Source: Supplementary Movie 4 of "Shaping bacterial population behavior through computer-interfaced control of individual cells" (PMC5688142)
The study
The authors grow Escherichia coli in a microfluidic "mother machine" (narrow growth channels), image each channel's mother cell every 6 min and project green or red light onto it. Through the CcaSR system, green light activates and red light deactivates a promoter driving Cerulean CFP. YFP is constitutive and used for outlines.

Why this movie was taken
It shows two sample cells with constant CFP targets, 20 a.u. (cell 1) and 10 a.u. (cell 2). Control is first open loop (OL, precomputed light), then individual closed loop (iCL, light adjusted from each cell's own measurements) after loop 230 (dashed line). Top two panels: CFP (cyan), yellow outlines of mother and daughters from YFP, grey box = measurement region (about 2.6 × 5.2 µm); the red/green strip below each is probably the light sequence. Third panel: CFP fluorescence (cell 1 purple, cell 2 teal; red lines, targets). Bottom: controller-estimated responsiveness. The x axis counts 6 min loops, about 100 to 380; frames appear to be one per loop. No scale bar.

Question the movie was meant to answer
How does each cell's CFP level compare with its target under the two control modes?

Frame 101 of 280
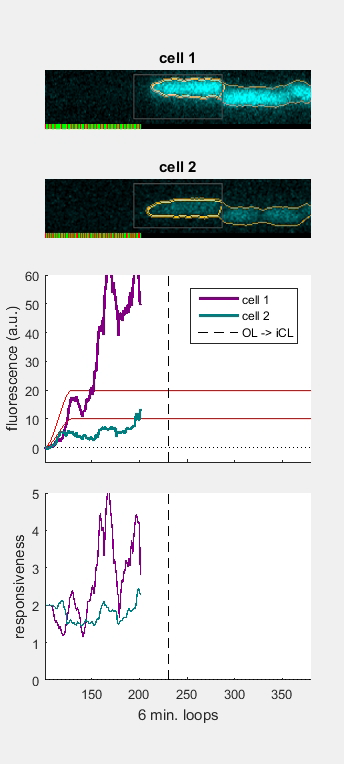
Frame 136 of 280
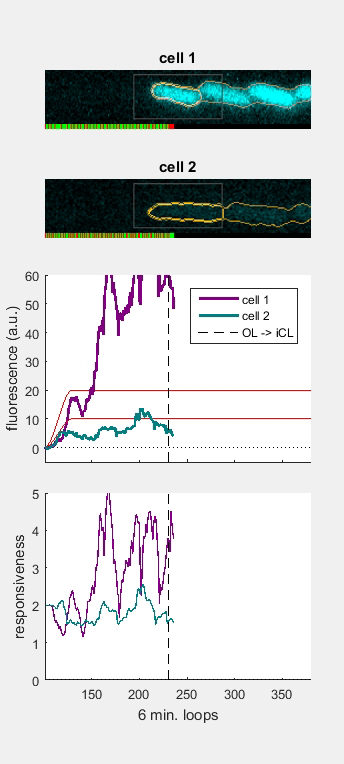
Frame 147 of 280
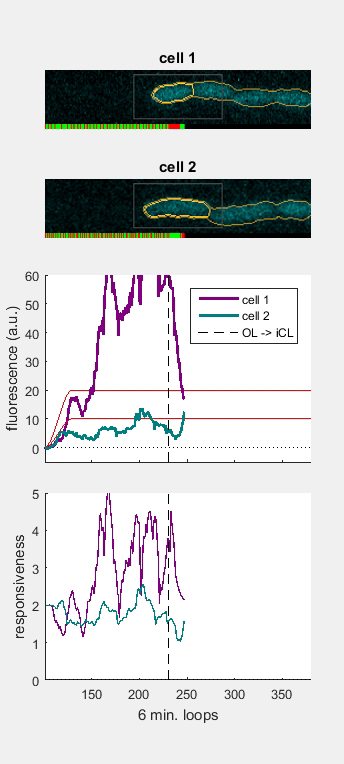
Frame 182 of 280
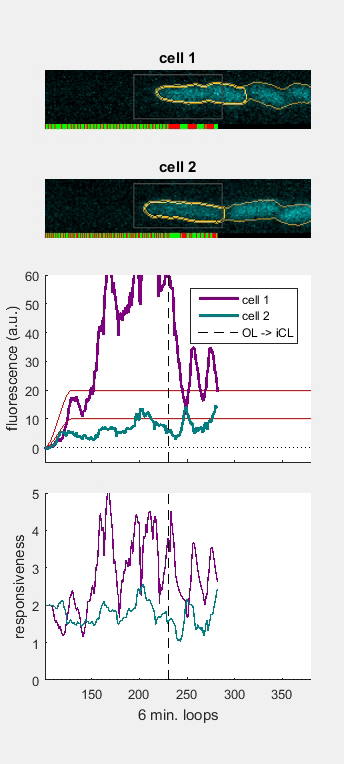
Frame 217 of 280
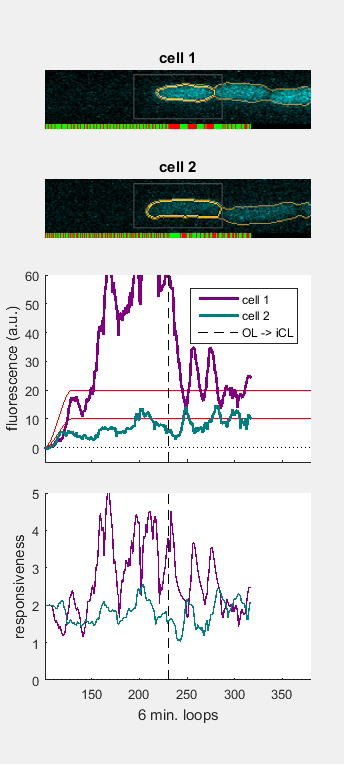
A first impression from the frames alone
Mother 1's expression climbs about threefold under unchanged open-loop logic and stays high for hours. Frames show CFP going from about 20 to 60 between loops 151 and 166 while the light stays mostly green and the mother keeps growing and dividing. It then stays mostly above 40 until feedback begins, across more than ten divisions. Similar light had held only 12-17 earlier, so CFP made per unit of green light changed. Inference: a heritable change in sensor, regulator or plasmid dose, a slow build-up under sustained green, or a global rise in expression. The daughters descend from this mother, so they do not separate these. The end of the high state coincides with feedback, so the movie cannot show whether it would have ended on its own.

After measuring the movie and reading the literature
One bacterium's light response temporarily jumps about threefold
Under a nearly unchanged fixed light programme, one bacterium and the descendants in its channel became about three times brighter in a light-controlled protein for about 13 divisions, and later gave ordinary levels under similar light: a kind of swing in responsiveness that the authors already describe.

Two tests that would settle the cause cannot be run: YFP intensity and delivered light are not shown. What can be said concerns one lineage, one of two cells in this movie.

The bright episode is real. Cell 1 sat at 12-17 units of CFP, climbed from 17 at loop 146 to 58 by loop 166, and stayed above roughly 43, often off the 60-unit axis, until feedback began. The raw image brightens with the plotted line while the empty channel hardly changes.

Commanded light was nearly unchanged, 65-77% green before and 65-74% after, and the mother kept doubling every 36-40 minutes for about 13 divisions. Against the authors' model, CFP went from 0.74 to at least 2.4 times the prediction. The model reads low for this experiment, whose group mean is about 30; against that group the cell went from about half to about twice. So CFP made per unit of commanded green rose.

Some results go against a cell-private event. Cell 2, far dimmer, rose 2.2-fold at the same time, and the two open-loop traces correlate at 0.79. Descendants brightened with the mother, which fits inheritance or anything acting on the whole channel. A local light change therefore keeps about 15%; flat group means argue against a chip-wide cause.

The state did end. At loops 285-335, 70% green gave 19.7 units, exactly the model's value, though here the controller chose the light; the response then rose again to 1.4 times. This argues against mutation. In Movie 3, two cells under identical light differed eightfold at loops 200-210, then about twofold by 220-230, still in open loop. Over three author-chosen movies, 2 of 5 open-loop cells show such a jump; Movie 2's cell does not.

A slow, reversible swing in responsiveness describes this best. Its origin is untested. Plasmid dose is a candidate, since the system sits on two plasmids in medium without selection.

The authors already report the phenomenon. Their text says some open-loop cells stay far above average for long periods, Fig. 3a marks an 'extended excursion' with an asterisk, Fig. 3b plots this experiment, and the supplement describes very quick and large changes in responsiveness, with an example. The nearest other papers opened, on large-scale CcaSR control and plasmid copy-number variation, fit this picture. What is left as new is a detail of one channel.

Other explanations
1. Local change in delivered light or other field-level influence (registration, focus of projection, temperature), about 15%. For: only the command is drawn; whole channel brightens; cell 2 rises 2.2-fold together. Against: group means flat; red at loop 232 acted at once. My first-draft argument that permanent green gives an average cell only 43 a.u. (28 with measured dilution) is weak, because the real group already exceeds the model by about 1.4-fold, so it does not exclude this. Whether cells 1 and 2 share a field is not stated in the movie.
2. Mutation or lasting plasmid change, about 3%. Against: observed/model 1.00 at loops 285-335.
3. Slow build-up under sustained green, about 2%. Against: group mean flat, same duty later gives 19.7, Movie 3 partner does not rise at loops 190-210.
4. Slower dilution, about 1%.
5. Camera gain, imaging focus, display or segmentation, about 1% (the trace is a 97th-percentile pixel, independent of outlines).
6. Global expression capacity (a form of the main explanation, not separable without YFP); growth does not speed up.

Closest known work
Nearest: PMC5688142 (source, opened): same phenomenon and same data; no molecular cause given. PMC10923782 (opened, passages): CcaSR in E. coli mother machines, thousands of cells; says expression varies between and within single cells over time; GFP, CcaSR v3, no analysis of such jumps in the passages read. PMC10960800 (opened, passages): plasmid copy-number variation gives reversible expression differences in E. coli MG1655; no light control. PMC5007438 (not opened, search abstract): bulk optogenetic feedback in E. coli. PMC5662224 (not opened, search abstract): noise of plasmid expression. Left as new: only details of one channel, namely descendants brightening together and observed/model back to 1.00 about 5-10 h later.

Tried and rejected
Gain or background change; repeated frames; change in commanded light; growth slowdown; average-cell response to commanded light. Point-by-point inversion into responsiveness blew up to negative values in red and is not used. Permanent-green ceiling as proof against a light fault: withdrawn. 'Cell 2 stays flat' from image brightness: withdrawn; the low-signal display hides a 2.2-fold rise in the plotted trace. Mother-distal correlation uses display brightness with a rough background; distal cells were already 1.4-1.7 times brighter before the jump.

